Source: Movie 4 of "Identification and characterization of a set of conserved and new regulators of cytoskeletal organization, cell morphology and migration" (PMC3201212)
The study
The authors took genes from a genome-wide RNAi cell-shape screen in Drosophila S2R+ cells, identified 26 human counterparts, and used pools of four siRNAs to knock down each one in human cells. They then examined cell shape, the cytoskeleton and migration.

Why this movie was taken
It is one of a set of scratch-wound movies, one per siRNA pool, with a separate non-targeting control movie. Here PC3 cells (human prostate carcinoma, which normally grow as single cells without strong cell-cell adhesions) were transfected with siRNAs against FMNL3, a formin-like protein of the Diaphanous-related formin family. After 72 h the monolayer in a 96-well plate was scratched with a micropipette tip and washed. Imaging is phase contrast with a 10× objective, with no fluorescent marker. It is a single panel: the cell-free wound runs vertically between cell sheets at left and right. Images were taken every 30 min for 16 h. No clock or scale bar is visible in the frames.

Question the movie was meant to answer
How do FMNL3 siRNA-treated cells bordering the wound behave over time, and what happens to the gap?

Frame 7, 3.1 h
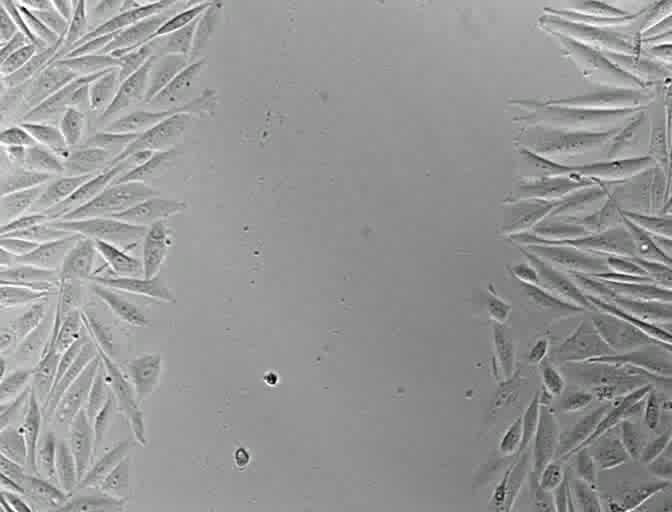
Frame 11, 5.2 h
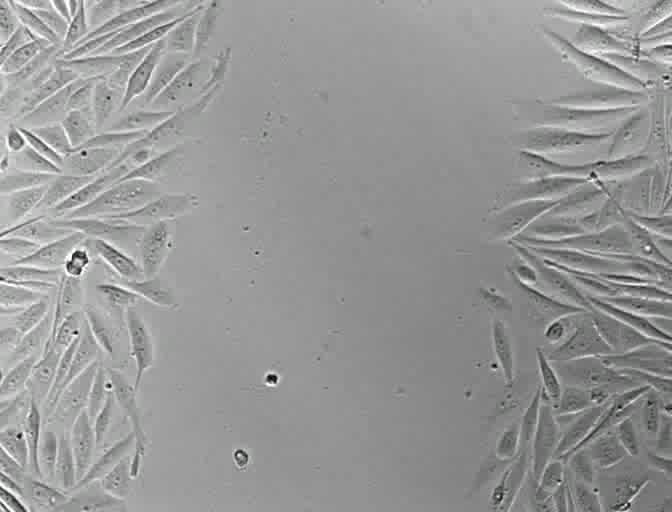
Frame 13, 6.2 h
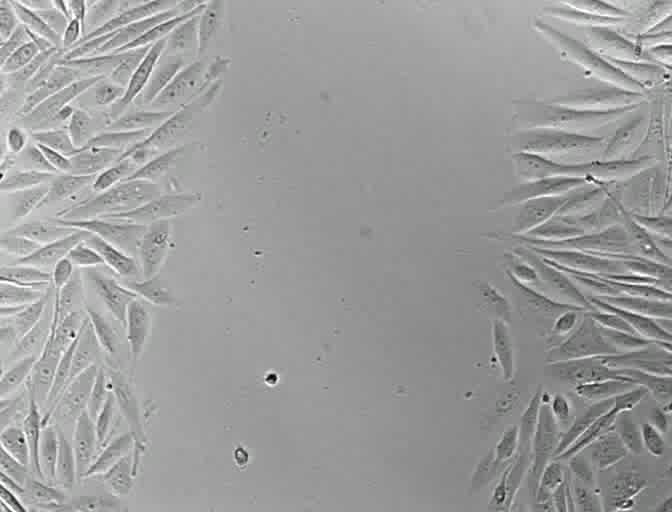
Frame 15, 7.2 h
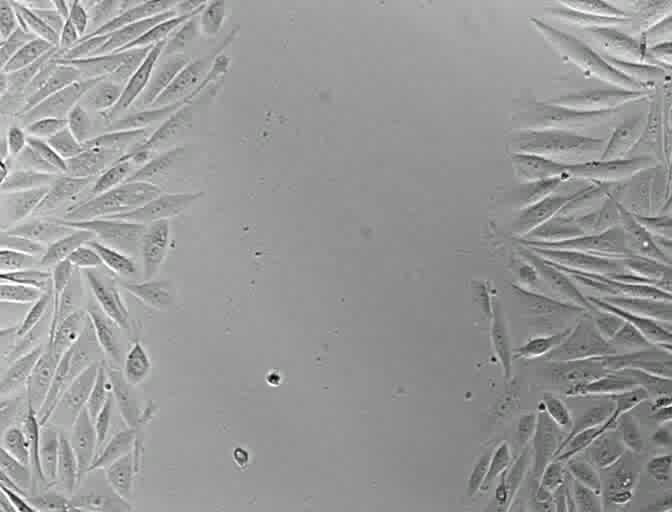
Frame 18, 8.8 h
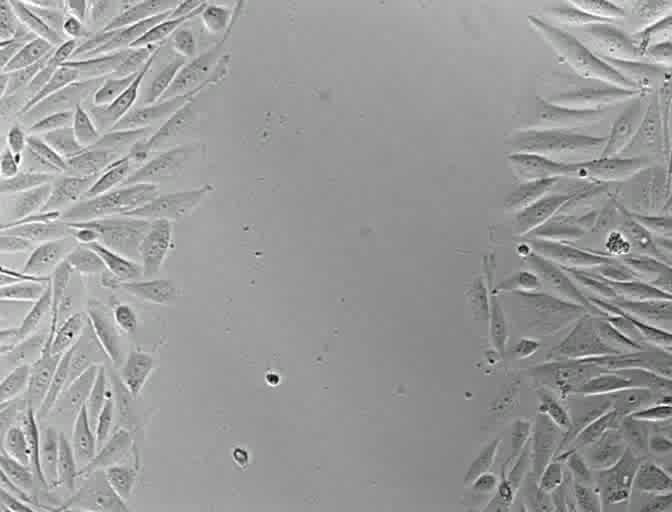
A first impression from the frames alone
A narrow, bead-tipped process creeps forward for about 12 h without collapsing or forming a lamella. My notes stress protrusions that extend and collapse, but this one does neither. Seen: from about 3 h to 16 h one tip moves gapward in small steps with little reversal. From about 7.7 h it carries a dark terminal bead. No broad front is visible, and the body behind becomes a stretched triangle. Inference: these cells may have a second motility mode, a stable adhesive spike that ratchets forward slowly, alongside fast but reversible lamellae. If so, the defect may be in turning a stable tip into a broad front, not in protrusion lifetime. Alternatives are one unusual cell, or debris stuck to the tip that makes it easy to follow.

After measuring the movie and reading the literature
A slow pointed cell crawls with its body following
One FMNL3-siRNA prostate cancer cell at the wound edge keeps a mostly pointed front that moves steadily into the gap for about 13 hours, and its nucleus follows, so this one cell looks like a slowly crawling elongated cell and gives no evidence for a separate mode of movement.

The test that the proposed second motility mode needs, tracks of all edge tips in knockdown and control, was not made, and tool calls are exhausted. What follows rests on one fully tracked cell and one followed by eye.

A pointed cell on the left wound edge does move its tip into the gap almost without pause. From frame 7 to 32 the tip travelled 68 px net on a 70 px path, with no step back above half a pixel. An edge finder ignoring hand positions agreed at threshold 6, but lost the faint tip in three steps at threshold 8. Gap debris stayed put.

Two corrections matter. First, the body is not left behind. A nucleolus-like spot moved 52 px. Its distance to the tip grew from 41 to 54 px by frame 17, then stayed at 49-56 px. So the process lengthened early, with the tip outrunning the nucleus, and afterwards the whole cell moved at one pace. Second, the front was blunt or forked at frames 9-12 and split at frame 25. The bead comes and goes, its contrast varying about fivefold, which argues against fixed debris; compression limits any further claim.

A second cell, upper left, carries a dark-ended tip about 57 px forward in frames 21-32 and frees its rear. Its nucleus was not tracked.

Other movies are mixed. By eye, 0 of 5 showed an equal creep. The control has a long-lived pointed process that extends and partly retracts; FNBP3 has dark-ended processes that extend and stall. A coarse edge screen flagged steadily advancing bands in FMNL3 (5 of 42, four on the target's side), FNBP3 (6), LIMD1 (5), FAM40B (2), ZRANB1 (1) and control (0). The control zero goes against calling the behaviour ordinary. But bands are not independent cells, there is one movie per condition, and detaching control cells break the measure. The FNBP3 and LIMD1 counts go against FMNL3 specificity.

The source paper reports that FMNL3-depleted PC3 cells are elongated, with long protrusions carrying actin bundles and microtubules at the tips, and slow. It traces no tip that I found. The nearest other paper opened shows lamellipodium-deficient fibroblasts led by a single thin pseudopod. FMNL2/3 knockdown in melanoma cells slows protrusion without shortening lamellipodial lifetime. What remains new is one descriptive track.

My reading, at about 75% for this cell, is slow whole-cell crawling with a tapered front. A separate adhesive-spike mode is not supported. Cause, adhesion, actin and microtubules are untested.

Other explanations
1. A distinct stable-spike mode that cannot become a broad front (about 7%). For: nearly reversal-free tip; the coarse edge screen found bands with net >=30 px and no step back >8 px in 4 of 42 (FMNL3) versus 0 of 42 (control). Against: the body follows; the front was blunt or forked first and narrow later; FNBP3 scored 6 of 42 and LIMD1 5 of 42. Neighbouring bands share cells, there is one movie per condition, and detaching control cells break the screen.
2. Steady slow fronts as a general trait of slow elongated knockdowns (about 40%; overlaps with the best explanation). For: a check counts; FNBP3 processes that persist. Against: FAM40B, also elongated, scored 2 of 42; the band counts were not checked cell by cell; the FNBP3 process stalls rather than creeps.
3. Debris stuck to the tip (about 5%). Against: the dot doubles, fades and re-forms, and a second cell has one. For: floating debris lies near this cell at frames 5-6.
4. Drift, splicing or replacement by another cell (under 3%). Against: fixed debris particle and a trackable nucleolus.
5. Cell pushed forward by neighbours (about 5%). Not testable here.

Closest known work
Nearest: PMC7407199 (passages opened). Nckap1-null fibroblasts without lamellipodia elongate and move on 2D with a single thin pseudopod, with microtubules in the extension and focal-adhesion proteins at its tip, pulling the body along. Same by shape and motion (inference); differs in cell, gene and substrate. What is left as new is only a descriptive tip-and-nucleus track of one FMNL3-siRNA PC3 cell.
PMC3201212 (source, opened): same cells and knockdown, elongated with actin-tipped protrusions and slow; no time course of one tip found.
PMC5364437 (passages opened): FMNL2/3 knockdown slows lamellipodium protrusion and migration in B16-F1 with lamellipodial persistence unchanged; differs in having broad lamellipodia.
Abstract only, not opened: PMC3817791 (Rac-deficient fibroblasts without apparent lamellipodia); PMC5111583 (LARP4 depletion elongates PC3 cells but increases migration); PMC4589889 (integrin 'sticky finger' tips).

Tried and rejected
First edge-band screen returned only NaN and was rewritten. The rewritten screen flags the target cell's bands (rows 168, 192), so it can see the case, but its control zero is weak: diagonal wound and detaching cells. Flagged bands: FMNL3 5 of 42 counting both sides (left 4, right 1), FNBP3 6, LIMD1 5, FAM40B 2, ZRANB1 1, control 0; the FMNL3 '4' quoted elsewhere is its left edge, 4 of 21. Bead contrast as an adhesion measure was rejected (compression, size). The control spindle tip extends to about x 355 by frame 13 and pulls back to about 335-340 by frame 17: long-lived, not a steady creep. The FNBP3 process reaches x about 348 by frame 24 and is nearly static to frame 32. FAM40B right-edge cells extend and pull back within a few frames. No further tests could be run: all 40 tool calls were used.

